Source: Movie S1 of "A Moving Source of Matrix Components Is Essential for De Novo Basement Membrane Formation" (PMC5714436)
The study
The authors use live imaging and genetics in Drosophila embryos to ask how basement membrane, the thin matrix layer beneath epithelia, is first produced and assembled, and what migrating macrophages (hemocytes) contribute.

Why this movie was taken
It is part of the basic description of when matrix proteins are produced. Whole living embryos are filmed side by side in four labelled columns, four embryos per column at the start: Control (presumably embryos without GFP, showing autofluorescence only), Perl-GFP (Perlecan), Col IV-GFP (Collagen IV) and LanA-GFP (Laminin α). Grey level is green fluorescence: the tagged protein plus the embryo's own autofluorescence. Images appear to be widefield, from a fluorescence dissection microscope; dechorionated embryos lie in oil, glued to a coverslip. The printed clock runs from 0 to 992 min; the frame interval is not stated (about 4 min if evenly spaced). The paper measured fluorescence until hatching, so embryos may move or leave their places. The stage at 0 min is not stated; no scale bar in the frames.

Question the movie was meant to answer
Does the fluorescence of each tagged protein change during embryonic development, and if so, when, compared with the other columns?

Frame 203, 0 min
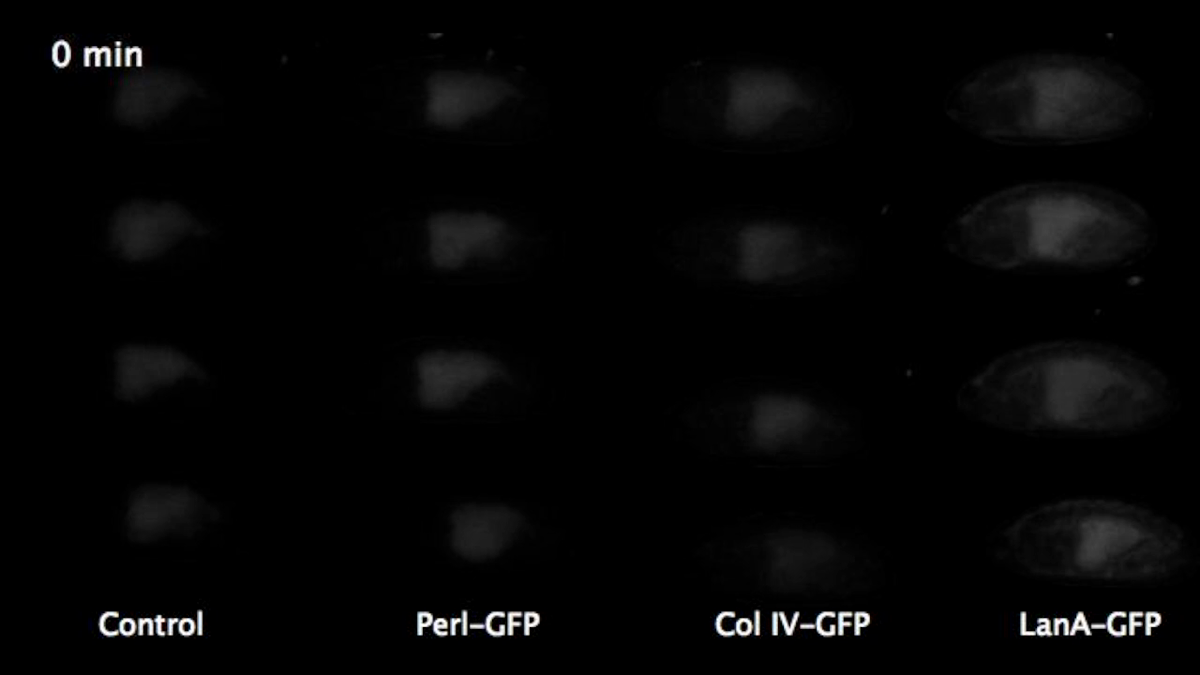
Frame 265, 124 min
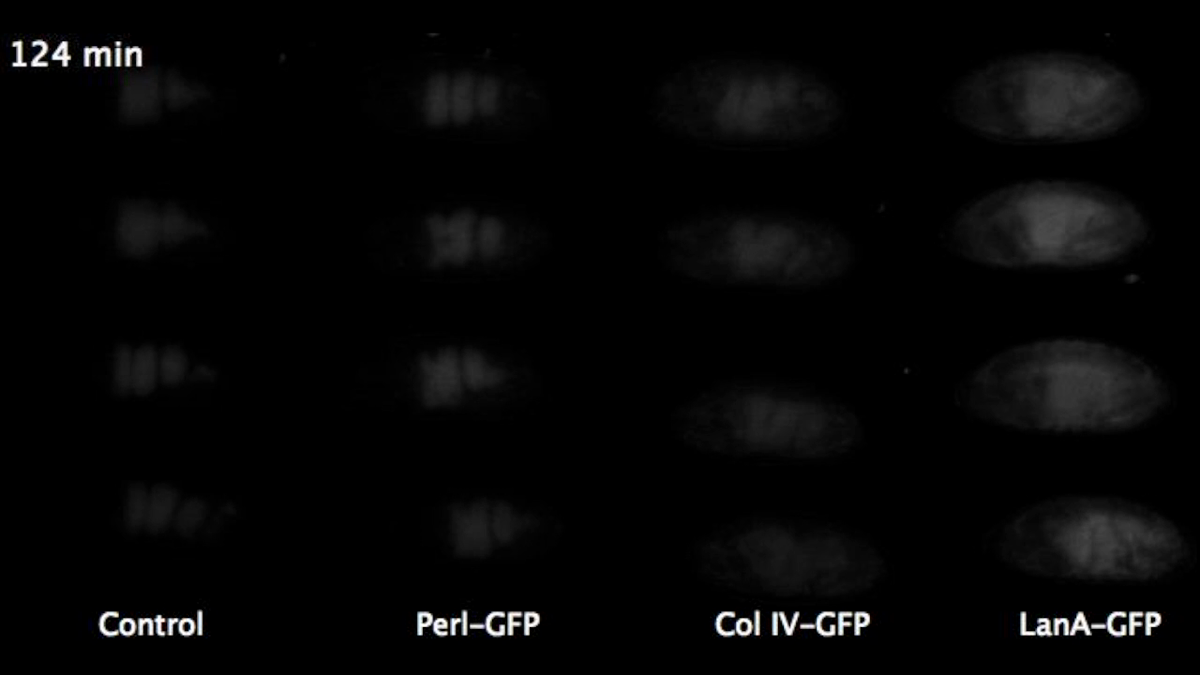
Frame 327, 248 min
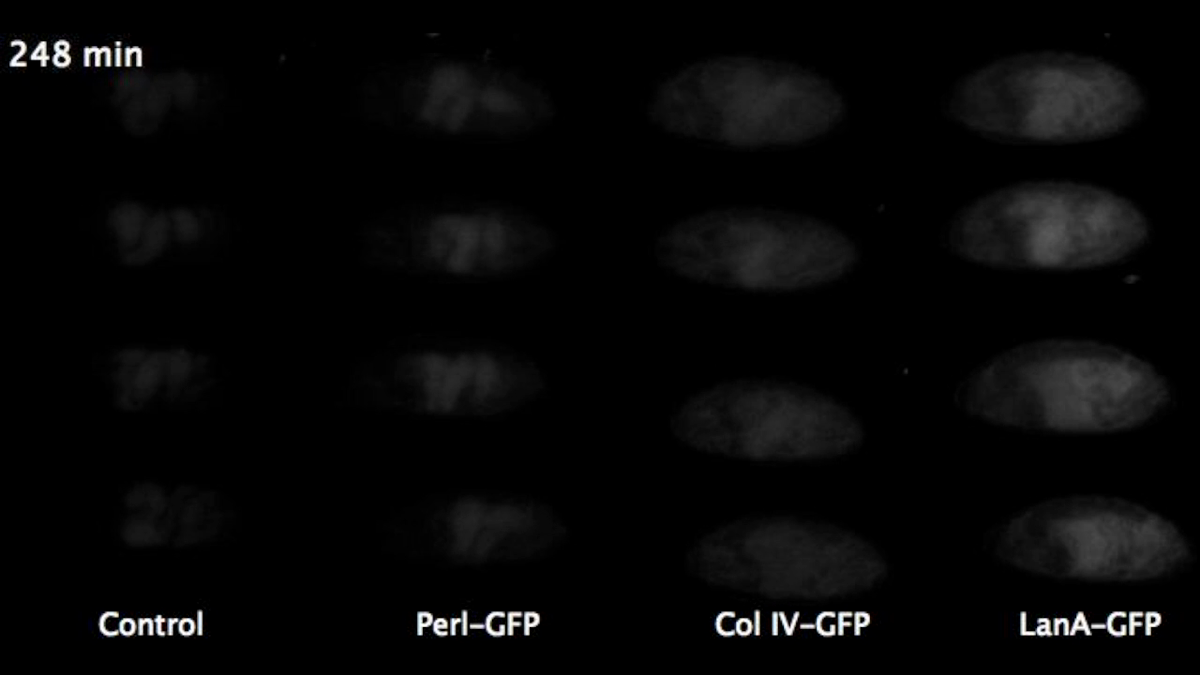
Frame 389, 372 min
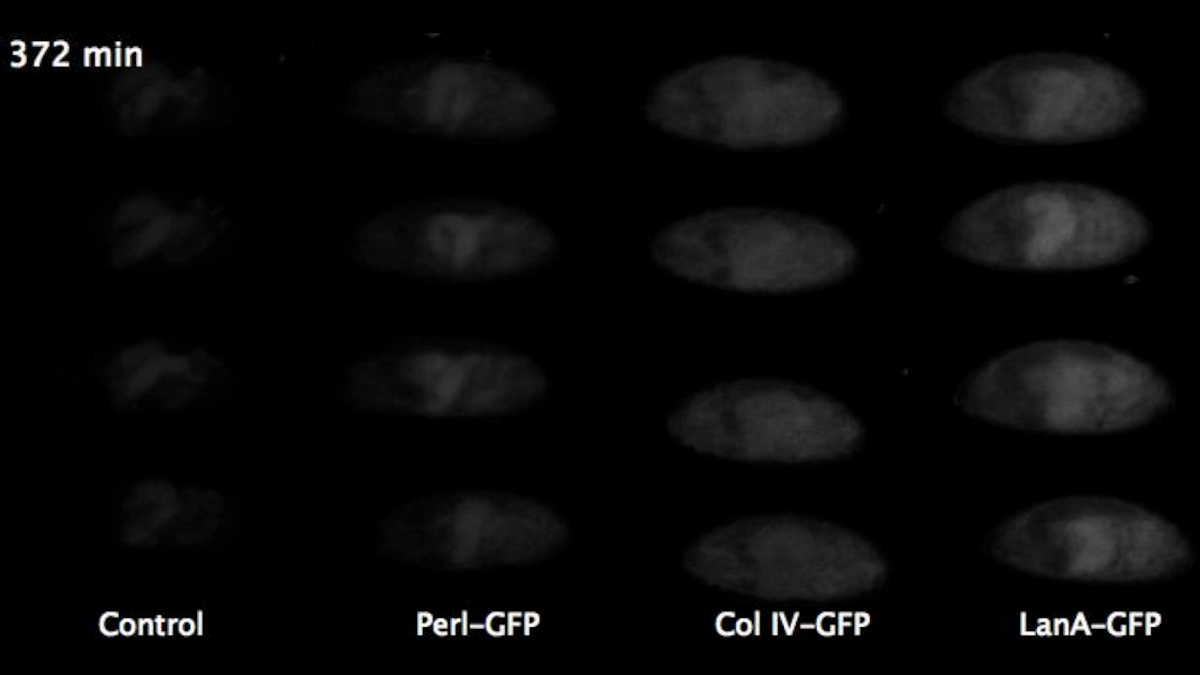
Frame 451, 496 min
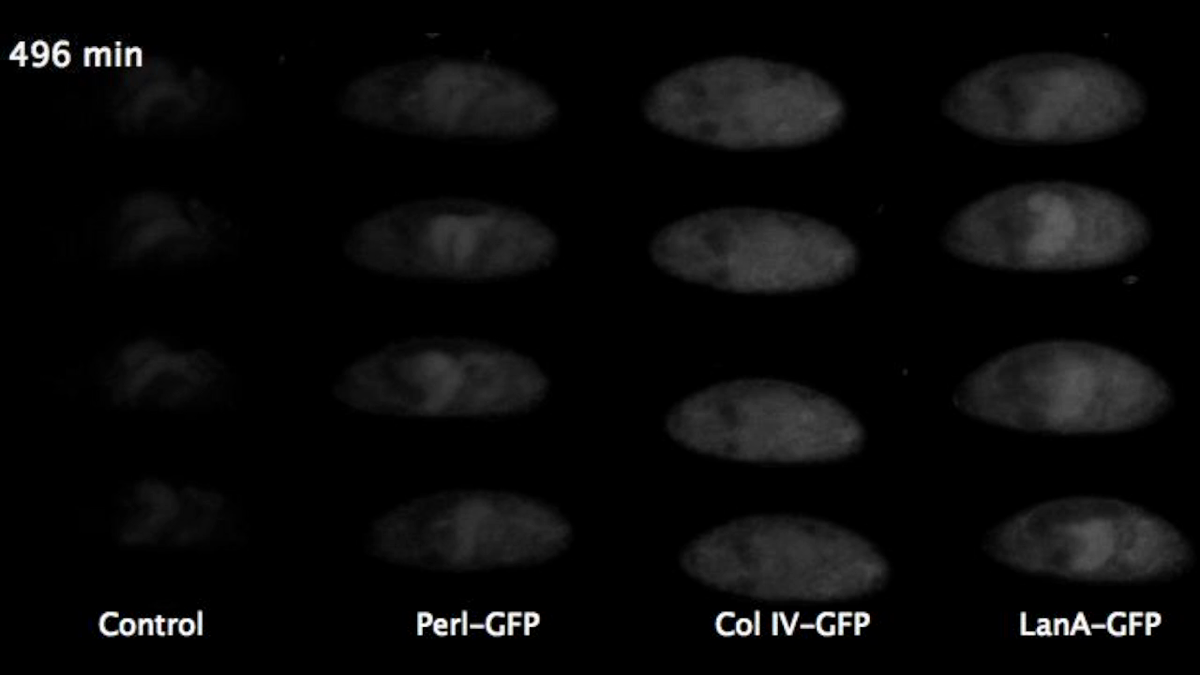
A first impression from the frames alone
The three matrix proteins become detectable in sequence over several hours: Laminin α, then Collagen IV, then Perlecan. At 0 min Laminin α already fills the body and Collagen IV is barely above controls, while Perlecan bodies look like controls. Collagen IV spreads through the body from about 60-90 min, Perlecan leaves background at about 140-200 min, and whole Perlecan bodies show from about 308 min. The midguts pass through similar shape changes in all columns, and most Laminin α embryos constrict no earlier than the others, so age differences alone do not explain the lag. A staggered supply could let each component build on an earlier one (inference). The dark display floor could delay the apparent Perlecan onset.

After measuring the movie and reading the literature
Three matrix proteins appear one after another
In fly embryos carrying glowing versions of three matrix proteins, Laminin is already rising when filming starts, Collagen IV follows and Perlecan becomes visible last; the source paper reports this order from this movie, and the movie itself proves the first step (Laminin before Collagen IV) far better than the second (Collagen IV before Perlecan).

Two limits come first. Aligning embryos by gut stage weakens the gap between Collagen IV and Perlecan, and clipping of the dark end could create part of it. Raw images, and embryos carrying two tags, were not available.

A basement membrane is built from several proteins, and this movie asks when each appears. In the head, away from the glowing yolk, four Laminin embryos start at 8-13.5 grey levels, four Collagen IV embryos at 2.3-4.1, four Perlecan embryos at 0.1-1.1 and four controls at 0-0.2. The heads pass 3 levels at 0 min for Laminin, by 52 min for Collagen IV, and at 212-292 min for Perlecan; no control does. So the visible sequence is there in all embryos counted.

The first step is strong. In every one of 16 embryo pairs, Collagen IV reaches 10% of its rise after Laminin, in head, gut and tail. Age does not explain it, since three of four Laminin embryos are still unhatched at 900 min, when two of four Collagen IV embryos have gone. A second movie repeats it, one embryo each.

The second step is weaker. By the clock, Perlecan reaches 10% after Collagen IV in 16 of 16 pairs in every region. But the Collagen IV embryos are somewhat older. Aligned to the anterior gut constriction, read by eye, the count is 16 of 16 in the head, 14 in the whole embryo, 12 in the gut and 8 in the tail, and by half-rise it has gone outside the head. In the first frame 73% of pixels are exactly zero. Making Collagen IV heads as dim as Perlecan and clipping 6 more levels leaves 6 of 16. I put a real Perlecan lag at about 75%, partly because the paper's own curve shows Perlecan flat while Collagen IV climbs.

None of this is new. The paper states the order from this movie, plots it in Figure 1B, and supports Laminin-first with mRNA and another Laminin subunit in Figure S1. Its mutants show that Collagen IV and Perlecan form disorganised deposits without Laminin, and that Perlecan levels fall without Laminin or Collagen IV, while Collagen IV levels do not fall without Laminin. The idea that later proteins build on earlier ones therefore comes from those mutants; the movie shows order, not cause. A later paper (PMC6177204) restates the hierarchy. What remains is a hint: Perlecan and Collagen IV mRNAs rise nearly together, so any Perlecan lag might arise after transcription. Given the weak aligned lag, that is only a suggestion.

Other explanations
1. Age mismatch. Collagen IV embryos constrict earlier (45-110 versus Perlecan 112-165 min). For: alignment lowers Perlecan-later pairs to 12/16 in gut and 8/16 in tail. Against: head stays 16/16. Enough alone for the whole Perlecan lag: about 12%. It cannot explain Laminin: at least 2 of 4 Laminin embryos (rows 2 and 3) constrict no earlier, and 3 of 4 are unhatched at 900 min, while 2 of 4 Collagen IV embryos have gone.
2. Display floor and dimmer Perlecan. For: an extra 4-6 clipped levels in the scaled Collagen IV heads removes most of the lag. Against: unclipped gut still 16/16 in clock time. Alone about 5%; with age, about 25% in total that the movie's Perlecan lag is not real.
3. Autofluorescence or maternal GFP. For: brighter yolk at 0 min in Perlecan and Laminin columns. Against: gives an offset, not a later rise. About 2%; may explain the Perlecan haze.
4. Splice, scale change or saturation: whole control signal flat to about 370 min, maximum grey 132. Under 1%.

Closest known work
PMC5714436 (opened, source): same finding, same movie, plotted and tested genetically; nothing of the main observation is left as new. PMC6177204 (opened, passages): restates the order citing the source and finds dependencies that differ between tissues; does not measure onset. PMC5695906 (not opened, a check abstract): embryonic hemocytes deposit laminins to migrate; no three-protein timing in the excerpt. PMC4068974 (not opened): heart matrix mutants, not onset timing.

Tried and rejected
My first reading, that the Perlecan lag survives alignment without overlap, rested on heads alone and is withdrawn for other regions. Two-segment break fits rejected as an onset measure: Laminin curves decelerate and the gut moves; they went against a whole-embryo lag. Low tail thresholds rejected because controls cross 1.5 levels at 72-144 min. 95th percentile scattered by yolk. Gut constriction was read by eye, by one reader, uncertain for Laminin, so Laminin was not age-aligned. Single best shift of Perlecan behind Collagen IV, 108 min, is not age-corrected.

